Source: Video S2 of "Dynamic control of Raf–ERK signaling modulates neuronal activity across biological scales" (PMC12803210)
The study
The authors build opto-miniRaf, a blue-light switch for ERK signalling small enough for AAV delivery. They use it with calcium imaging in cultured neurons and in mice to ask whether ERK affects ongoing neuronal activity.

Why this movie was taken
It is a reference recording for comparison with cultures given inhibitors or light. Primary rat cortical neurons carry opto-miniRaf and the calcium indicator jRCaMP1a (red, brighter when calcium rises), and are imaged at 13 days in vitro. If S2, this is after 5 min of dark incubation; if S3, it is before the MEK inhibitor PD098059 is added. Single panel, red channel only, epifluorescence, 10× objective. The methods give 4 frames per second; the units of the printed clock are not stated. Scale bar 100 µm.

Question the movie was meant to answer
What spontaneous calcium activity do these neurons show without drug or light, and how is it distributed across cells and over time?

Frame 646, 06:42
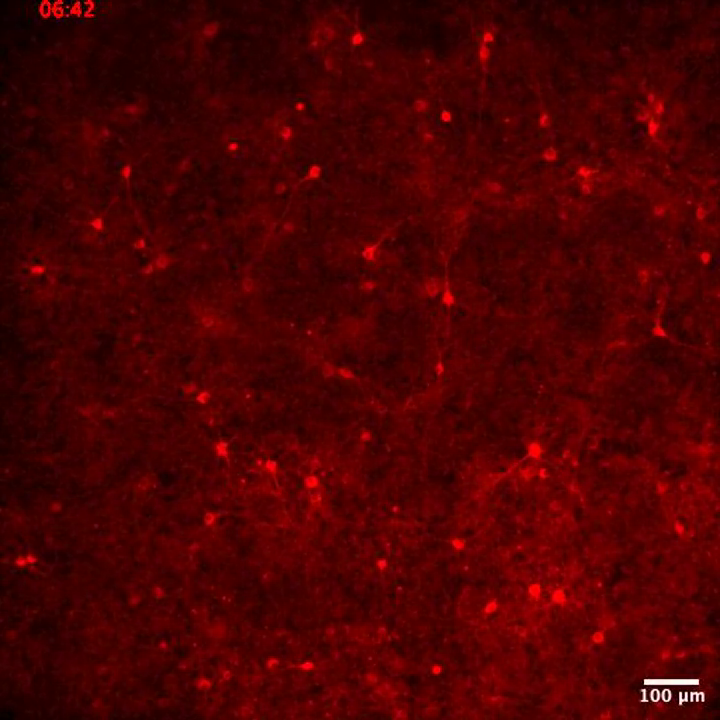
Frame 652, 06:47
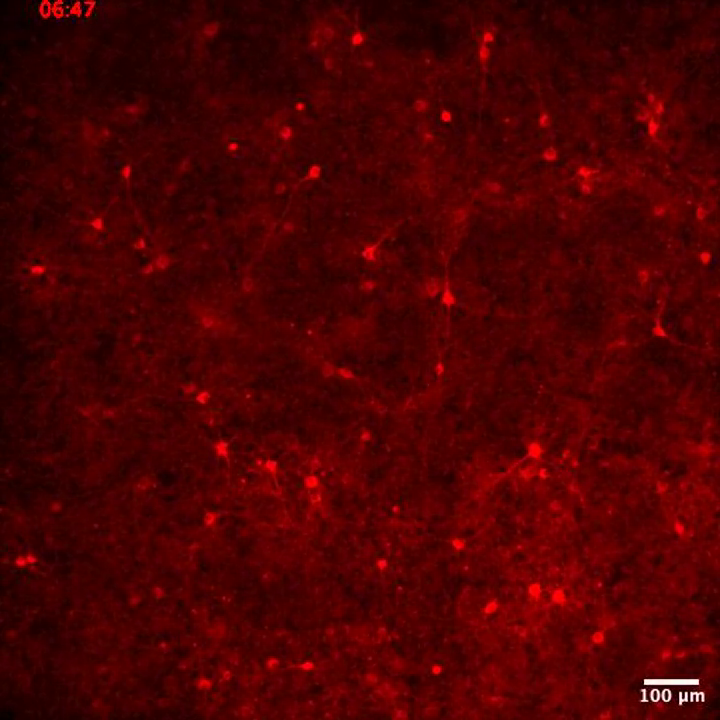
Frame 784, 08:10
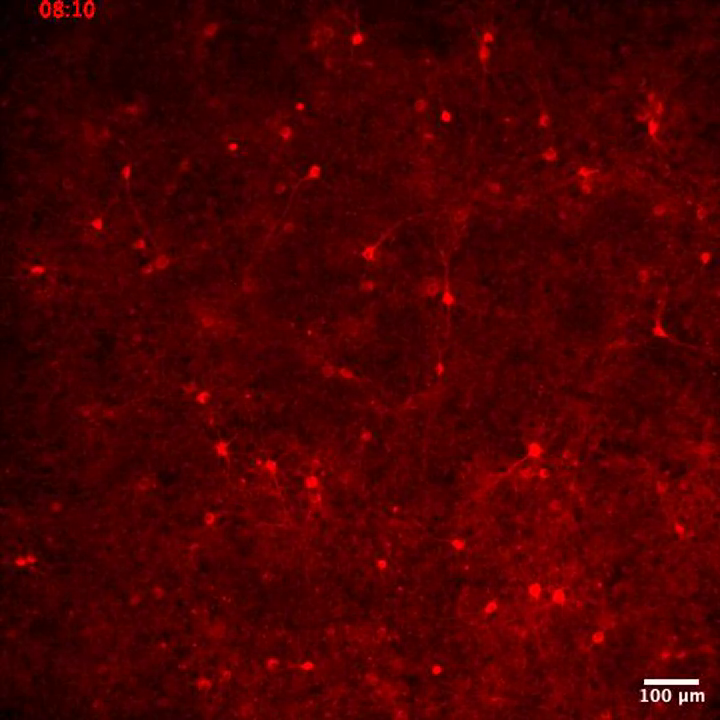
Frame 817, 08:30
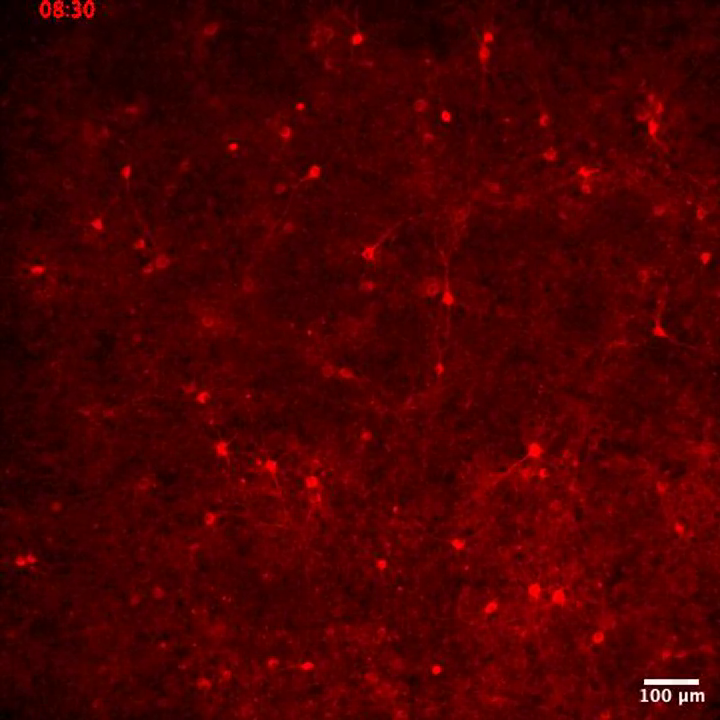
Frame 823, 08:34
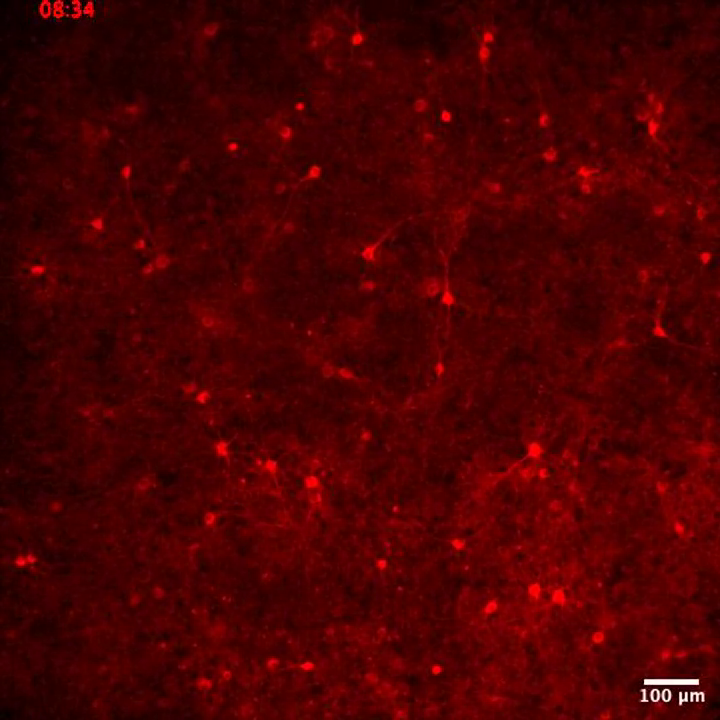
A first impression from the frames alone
One neuron fires alone, twice, with a slower transient than the network bursts. This soma brightens by about a third near 06:40 while its neighbours and the network are at rest, and does so again near 09:13, just after a network burst has faded. The first transient lasts about five clock units, whereas network bursts lose about 60% of their rise in 1.25 units and nearly all in 2.5. A single spike is unlikely to give such a long event. Guesses are a private spike train or plateau, calcium release from stores, or a non-neuronal labelled cell such as an astrocyte. Recurrence in the same cell argues against noise. The cell could be an intrinsically active neuron that sometimes helps start bursts, but neither solo event is known to have led into one.

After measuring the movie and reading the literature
One cultured neuron sometimes fires outside network bursts
A neuron in a cultured network that usually fires with the others also lights up outside the shared bursts a few times in twelve minutes, as about one in thirteen active cells in the dish does, and it is not shown that these private signals last longer.

What cannot be tested comes first. There is no electrical recording, no stain for cell type and no raw 4 frames/s data, so spikes, cell type and mechanism stay inferred.

The firing outside bursts is real. At frames 641 and 887 one soma in the upper-right rosette brightens by about 35-40% while the ring around it and the whole field stay within 1-2% of rest. The image does not drift, the spot is soma-sized, and the detector finds no negative quiet-time events in this movie.

Two parts need correcting. 'Twice, alone' is inexact. The soma also fires with the field at rest at frame 595, and at frame 311 just after a small rise. At frame 641 one distant site fires in the same frame and a neighbour brightens by 16%. By a strict rule, with no other site active, its lone events are 595 and 887. It joins about twenty network bursts as well. Strictly lone events occur in 11 of 146 active cells in this movie and in all five other movies opened (14 to 26 cells each). An earlier count of 39 sites was too high, because most of those events were shared with another site.

'Slower' is not established. Both named events keep about 66% after 1.25 s and 30% after 2.5 s, against about a third and 7% for the soma's typical burst response. But its burst at frame 177 is as long, its solo event at frame 595 is short, and four events against twenty give p of 0.06 to 0.10. Across 28 cells with both kinds of event, quiet-time events were, if anything, faster at the first step (p=0.02). In media-2 they leaned slower (p=0.08, 11 cells), so there is no general rule.

The best explanation is a short private spike train in an ordinary network neuron. The neuronal promoter, the fast rise and the shared bursts speak against an astrocyte or slow store release. Bursts follow lone events no sooner than chance: 47% of 17 within 5 s, against 44%.

The movie is most likely S3, since it overlays media-4. There this soma is near saturation, so its solo events cannot be tested.

The source paper plots such events as ticks outside the burst bands in Fig 3 and Fig S2 without discussing them. Individual calcium events beside network bursts are known in cultured neurons. This is a correct sighting of known behaviour; only the unproven slower decay would be new.

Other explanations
1. In this one soma, a longer private spike train or plateau: about 10%. For: three large solo/half-solo events all keep about 0.66 then about 0.3; three of four size-matched burst events fall faster. Against: p 0.06-0.10, the solo event at 595 decays like a burst, the burst at 177 is as long, and 58 of 2203 burst events at 38 sites are as slow. Needs raw data and more events. 
2. Store release or an astrocyte: about 3%. Against: onset within 1.25 s, gone in about 4 s, Syn-driven sensor, Ara-C, burst participation. Not excluded by staining. 
3. Artefact: about 2%. Flat ring and field, no drift, soma-shaped spot, 0 negative events in this movie. 
4. Leader cell: not supported and barely testable. This soma's three solo events precede bursts by 7.5, 5.0, 13.7 s (chance median 6.2 s; 1 of 3 within 5.1 s, chance 0.44). All 17 lone events: median 7.5 s, 47% within 5.1 s, chance 44%. 
5. A tiny co-active group rather than a private event: possible for frame 641 (one distant site fires too); not for 595 or 887 among the cells that can be seen.

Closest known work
Nearest: PMC6739638 (opened, passages): calcium imaging of dissociated organoid neurons, synchronised bursts 'with some spontaneous individual activities', with rasters. Same: individual calcium events beside network bursts. Differs: human, about 30 days after dissociation. 
PMC5549760 (opened, passages): hippocampal cultures on dense arrays; sparse asynchronous spiking between short bursts. Differs: spikes, 19-21 days. 
PMC11555060 (opened, passages): rat cortical cultures; a single neuron can start a burst. Not shown here. 
PMC4846379 and PMC6422079 (opened, passages): jRCaMP1a kinetics (half-decay 640 ms in mouse V1; off-rates 5.8 and 1.6 per s at 37 C). The solo tail (half-time about 1.5-2 s) is longer than that, so several spikes are likely; conditions are not matched. 
PMC9399774 (opened, passages): single-cell activity and synchrony in cortical cultures, related only. PMC3704672 (abstract only): burst leader neurons. 
Left as new: only this soma's unproven slower decay.

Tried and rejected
Neuropil bleed and global flicker. Drift. Noise (0 negative against 86 positive). My own claim that 39 sites fire alone: cut to 11 cells once co-active sites were excluded. My claim that solo events are never slower: media-2 leans the other way (0.44 vs 0.27 of peak left at +1.25 s pooled; paired p=0.08). Leader test (chance). Same cell after the inhibitor (near saturation). Literature searches.

